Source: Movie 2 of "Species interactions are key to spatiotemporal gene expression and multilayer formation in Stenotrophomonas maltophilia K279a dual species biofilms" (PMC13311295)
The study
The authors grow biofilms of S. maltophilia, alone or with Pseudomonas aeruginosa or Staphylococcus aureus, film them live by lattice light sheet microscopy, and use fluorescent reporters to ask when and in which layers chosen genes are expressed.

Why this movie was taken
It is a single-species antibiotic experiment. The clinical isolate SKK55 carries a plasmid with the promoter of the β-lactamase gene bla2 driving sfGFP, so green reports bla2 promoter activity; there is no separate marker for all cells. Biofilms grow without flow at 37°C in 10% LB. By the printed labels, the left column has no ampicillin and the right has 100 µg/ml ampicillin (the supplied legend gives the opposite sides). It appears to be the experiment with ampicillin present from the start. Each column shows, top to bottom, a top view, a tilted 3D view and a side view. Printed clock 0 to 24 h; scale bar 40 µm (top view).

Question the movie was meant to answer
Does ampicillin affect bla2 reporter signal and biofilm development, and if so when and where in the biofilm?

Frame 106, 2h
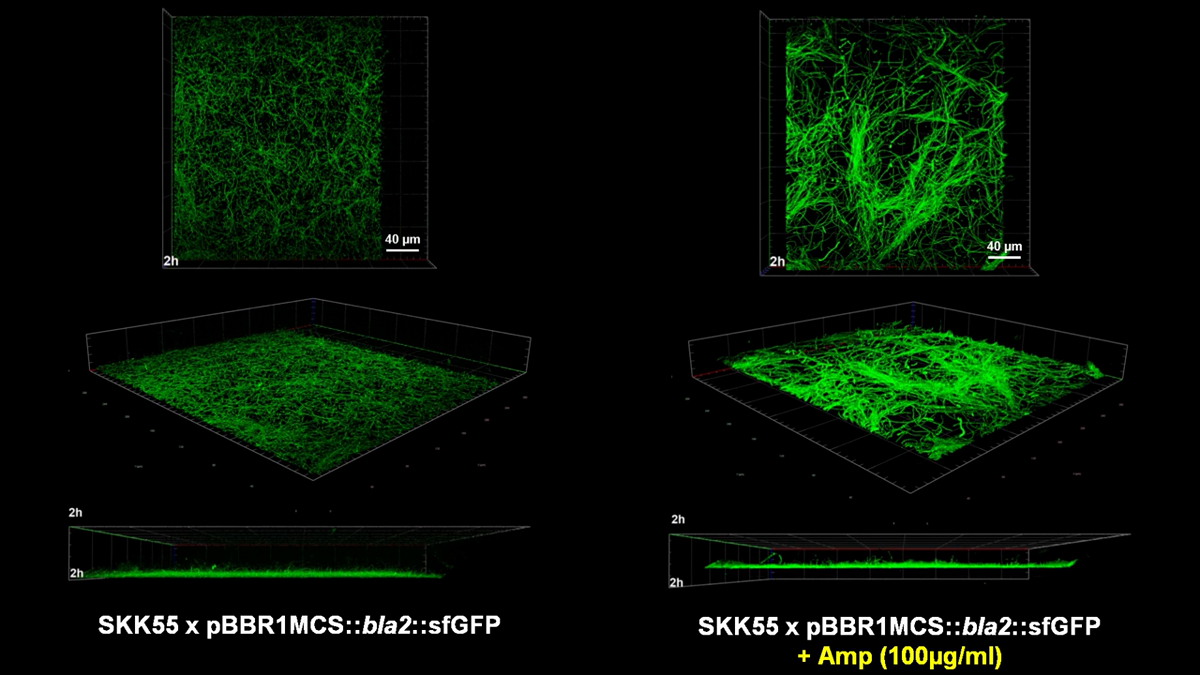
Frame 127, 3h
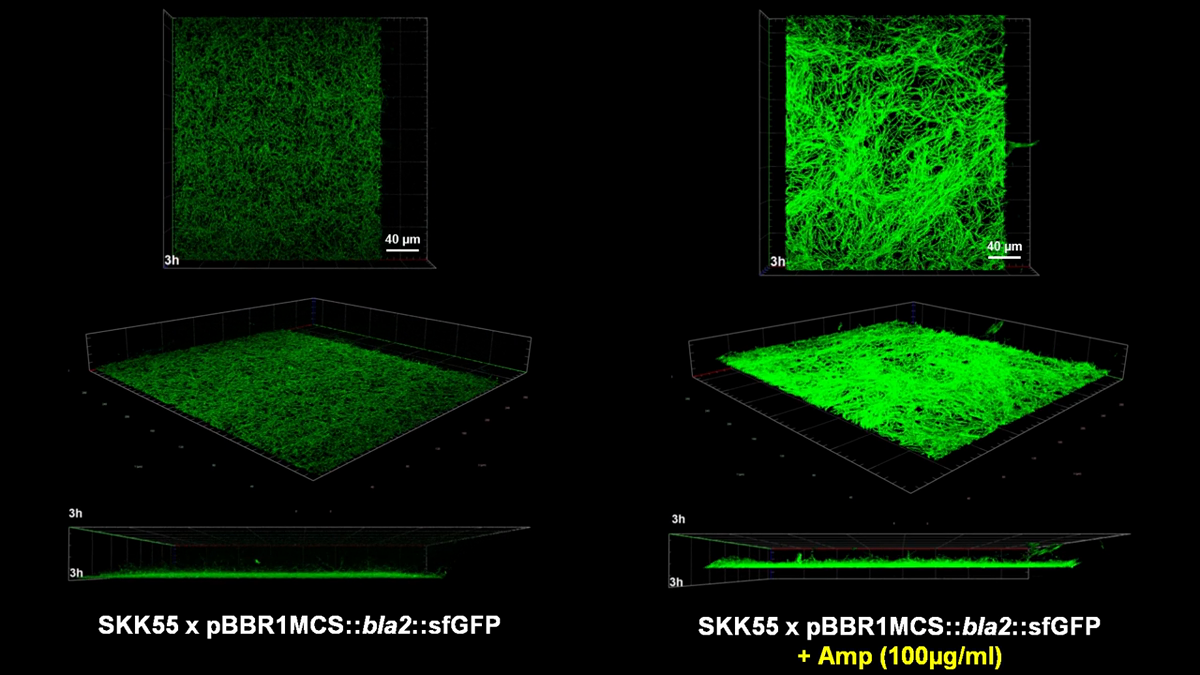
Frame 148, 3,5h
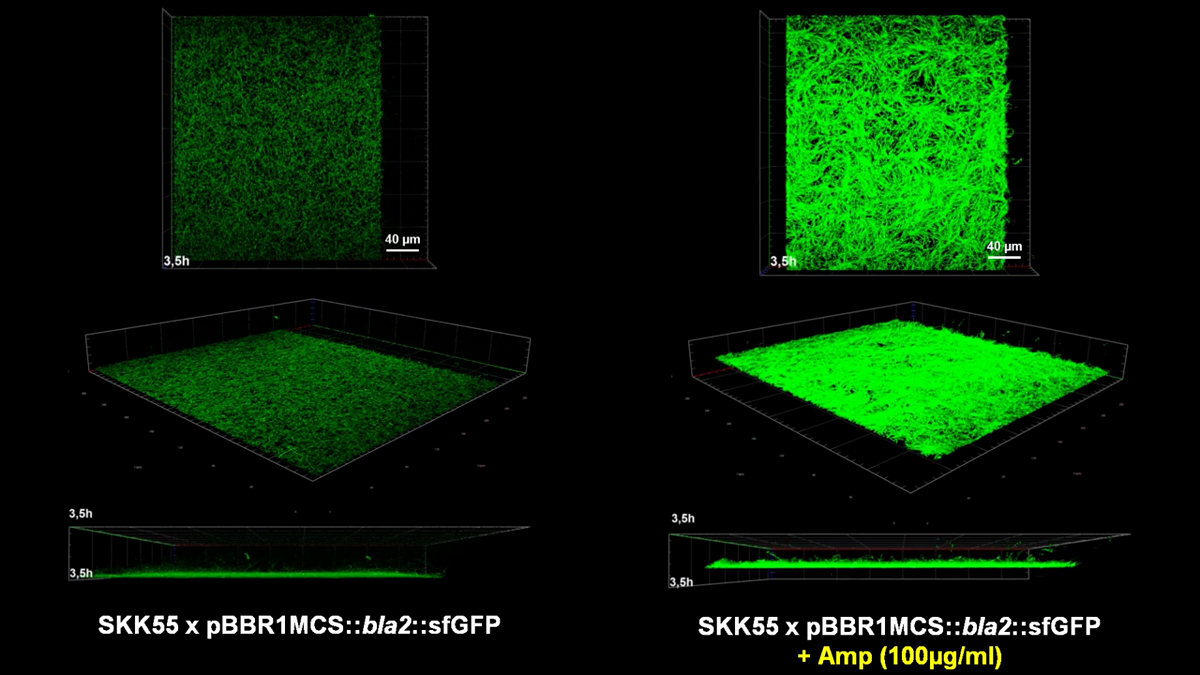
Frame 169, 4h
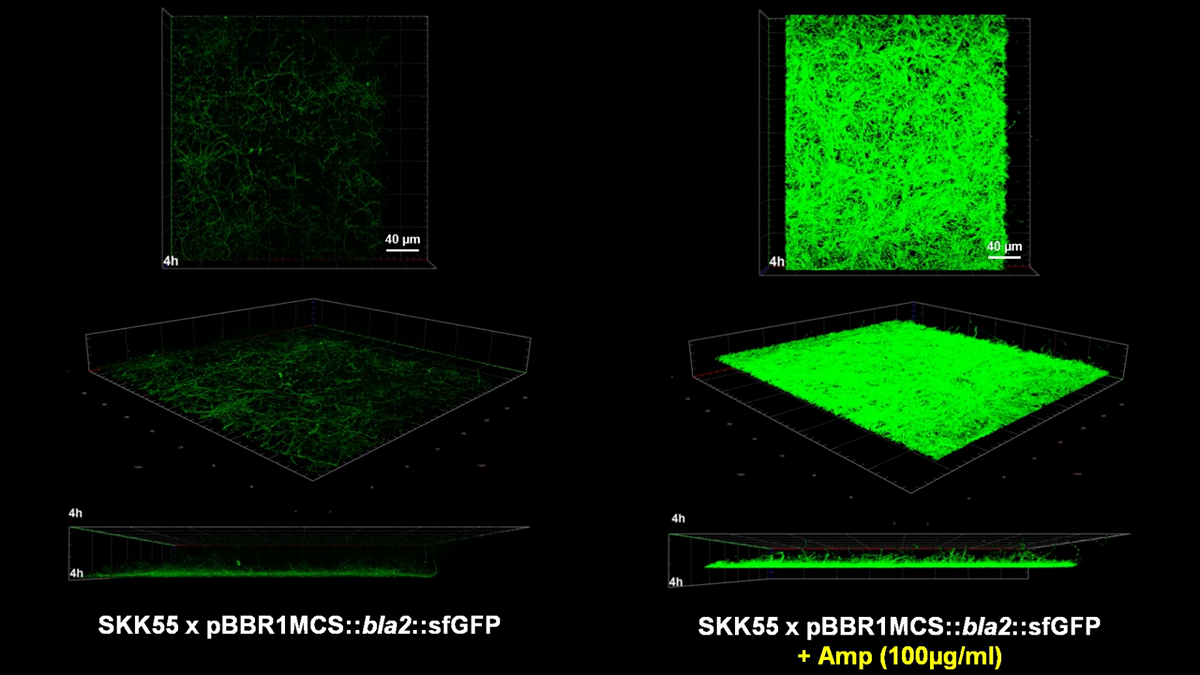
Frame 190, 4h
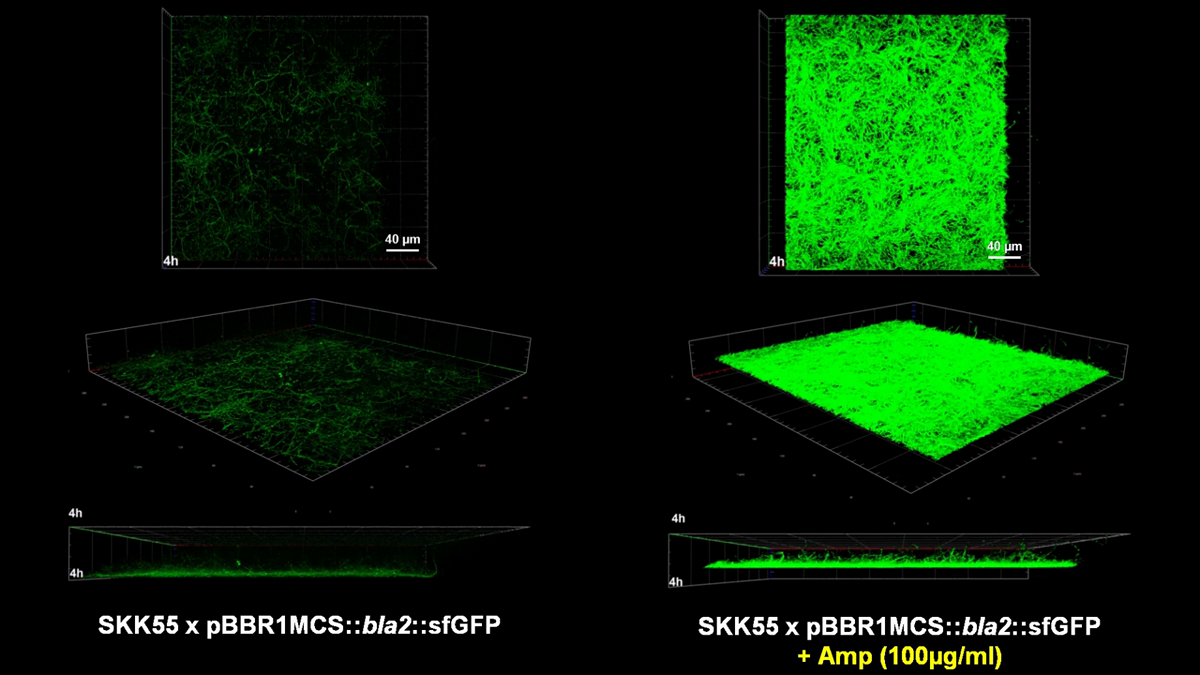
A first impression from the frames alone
Treated mat switches from long looping threads to fine short-grained texture while ampicillin is nominally present. Seen: long curved threads are traceable at 3 h, short kinked segments dominate at 3.5-4 h, and an even speckle is present by 5.5 h and later. Reporter signal stays high throughout. Established: β-lactams that block septal wall synthesis can keep cells filamentous. Inference: the loss of long threads may mark the time when secreted or periplasmic β-lactamase has cleared enough drug for septation to resume, giving a morphological readout of detoxification while stable sfGFP stays bright. Alternatives are chain separation with growth stage, upright crowded cells seen end-on, or saturation hiding long threads.

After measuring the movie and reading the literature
Crowding hides long threads in ampicillin-treated mat
In the one ampicillin-treated biofilm filmed, long threads stop being traceable from above as the mat fills in, but the one untreated biofilm loses its threads from view too, and earlier, while threads still rise above the treated mat for many hours, so the change cannot be read as the time when the drug was destroyed.

No measurement of cell length, septa or remaining ampicillin exists here, and at 0.83 pixel per µm septa cannot be seen. The proposed cause is therefore untested. What follows rests on one treated and one untreated recording.

Under ampicillin, SKK55 first shows long curved threads on the glass. From above they give way to short pieces and then speckle. The change is real but gradual: local alignment falls from 0.392 at 1.5 h to 0.141 at 5.5 h, then stays flat. Meanwhile coverage rises from a quarter of the field to nearly all of it, and a third of pixels approach saturation.

Does this mark the time when β-lactamase cleared the drug and division resumed? The evidence does not support that. The untreated biofilm makes the same change to the same floor without drug, 0.355 to 0.147 by 3.5 h. When its signal drops at 4 h, threads are visible again. Overlaying copies of the early treated image, thread length unchanged, reproduces nearly all of the fall to 4.5 h and about three quarters of the whole. Synthetic long and short threads are easily separated when sparse but barely when dense. Thread-like segments stand clear of the treated mat at 20 of 23 times from 5.5 to 16.5 h, by a detector with some false positives; by eye they last to about 14.5 h.

Several results cut the other way. After I corrected a control crop that included empty margin, the treated change proved to lag the control by about 2 h, and at matched coverage the treated mat is more aligned (0.366 against 0.188-0.236). That fits longer or bundled threads under ampicillin, but also sparser seeding. Saturation cannot explain the dim control. Overlay does not reach the final floor in either column, and treated alignment still falls from 4.5 to 5.5 h at steady brightness. Threads above the mat may not represent cells inside it.

I favour crowding and filling-in of a naturally thread-forming strain (about 60%), then growth-stage chain separation (20%) and detoxification (15%).

There is no independent repeat: Movie 3's untreated half is the same recording as this control. The paper does not discuss threads, and Fig. 4 plots only height and intensity. The biology is largely known: ampicillin-grown K279a forms chains in exponential phase and rods or aggregates later (PMC4667094), SKK55 biofilms contain long filamentous cells without drug (PMC7688217), and ESBL E. coli filaments and then recovers (PMC4367913). Only the 2 h lag is left as a lead. Low interest.

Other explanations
1. Detoxification: β-lactamase clears drug, division resumes, cells shorten. About 15% (raised after checks). For: treated lag of about 2 h and greater coherence at matched coverage; late fall at steady brightness; Fig. 4B basal peak near 4-4.5 h; precedent in ESBL E. coli (PMC4367913). Against: the control makes the same change without drug; threads persist above the mat; treated mat starts sparser (coverage 0.11 v 0.16-0.20 at 0.5 h) and has bundles, which could give the lag; one field each.
2. Drug-independent chain separation with growth stage. About 20%. For: unsaturated control becomes fine-textured by 2.5-3.5 h and overlay of its own threads does not fully explain this. Against: threads visible again in the control at 4-6.5 h.
3. Upright cells seen end-on, as sole cause. About 5%; may contribute to the 4.5-5.5 h residual. For: upward threads from about 4.5 h. Against: simulated tilted threads raised coherence (0.22 v 0.19) instead of lowering it.
4. Display change in the treated column: unlikely. No abrupt step there; the 3.5-4 h step is in the control, cause unknown. Gain plus clipping alone lowers a treated 3 h image from 0.286 to 0.222, so saturation contributes but is not enough.

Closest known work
PMC4667094 (opened), nearest: with 100 µg/ml ampicillin, K279a grows in long chains in exponential phase rather than as rods or aggregates as in stationary phase; bla promoter reporters used. Same species, dose, reporter type and direction of change; differs in strain and in not being a biofilm time-lapse.
PMC7688217 (opened): SKK55 biofilms contain many long filamentous cells without drug (72 h LIVE/DEAD). Same strain; endpoint only.
PMC4367913 (opened): ESBL E. coli filaments on cefotaxime and returns to normal size, attributed by the authors to hydrolysis. Same proposed mechanism; other species and drug, in culture.
PMC13228419 (not opened, abstract): cooperative detoxification in E. faecalis; no cell-length readout in the abstract.
Left as new: only a half-hourly record of the texture change in SKK55 biofilm and its roughly 2 h lag behind the control, in one recording each.

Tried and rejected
My earlier claim of a similar schedule in both columns, withdrawn: with a clean crop the control reaches the floor about 2 h earlier by coherence. Line-filter response alone is close in time (0.816 treated v 0.836 control at 3.5 h) but depends on coverage.
Control coherence from checks (crop included margin): discarded.
Skeleton lengths in the top view: unstable, discarded. Short/long line ratio: flat, uninformative. Side-view box lengths: merged objects, discarded for the counts in checks, which also have limits.
First registration failed (0.167); the rescaled one with a wrong-time control worked. One side-view crop missed.
K279a (mmc8) was only viewed, not measured. Ampicillin at 24 h (mmc10) lights short objects without obvious threads; drug timing and age differ, so not a test.

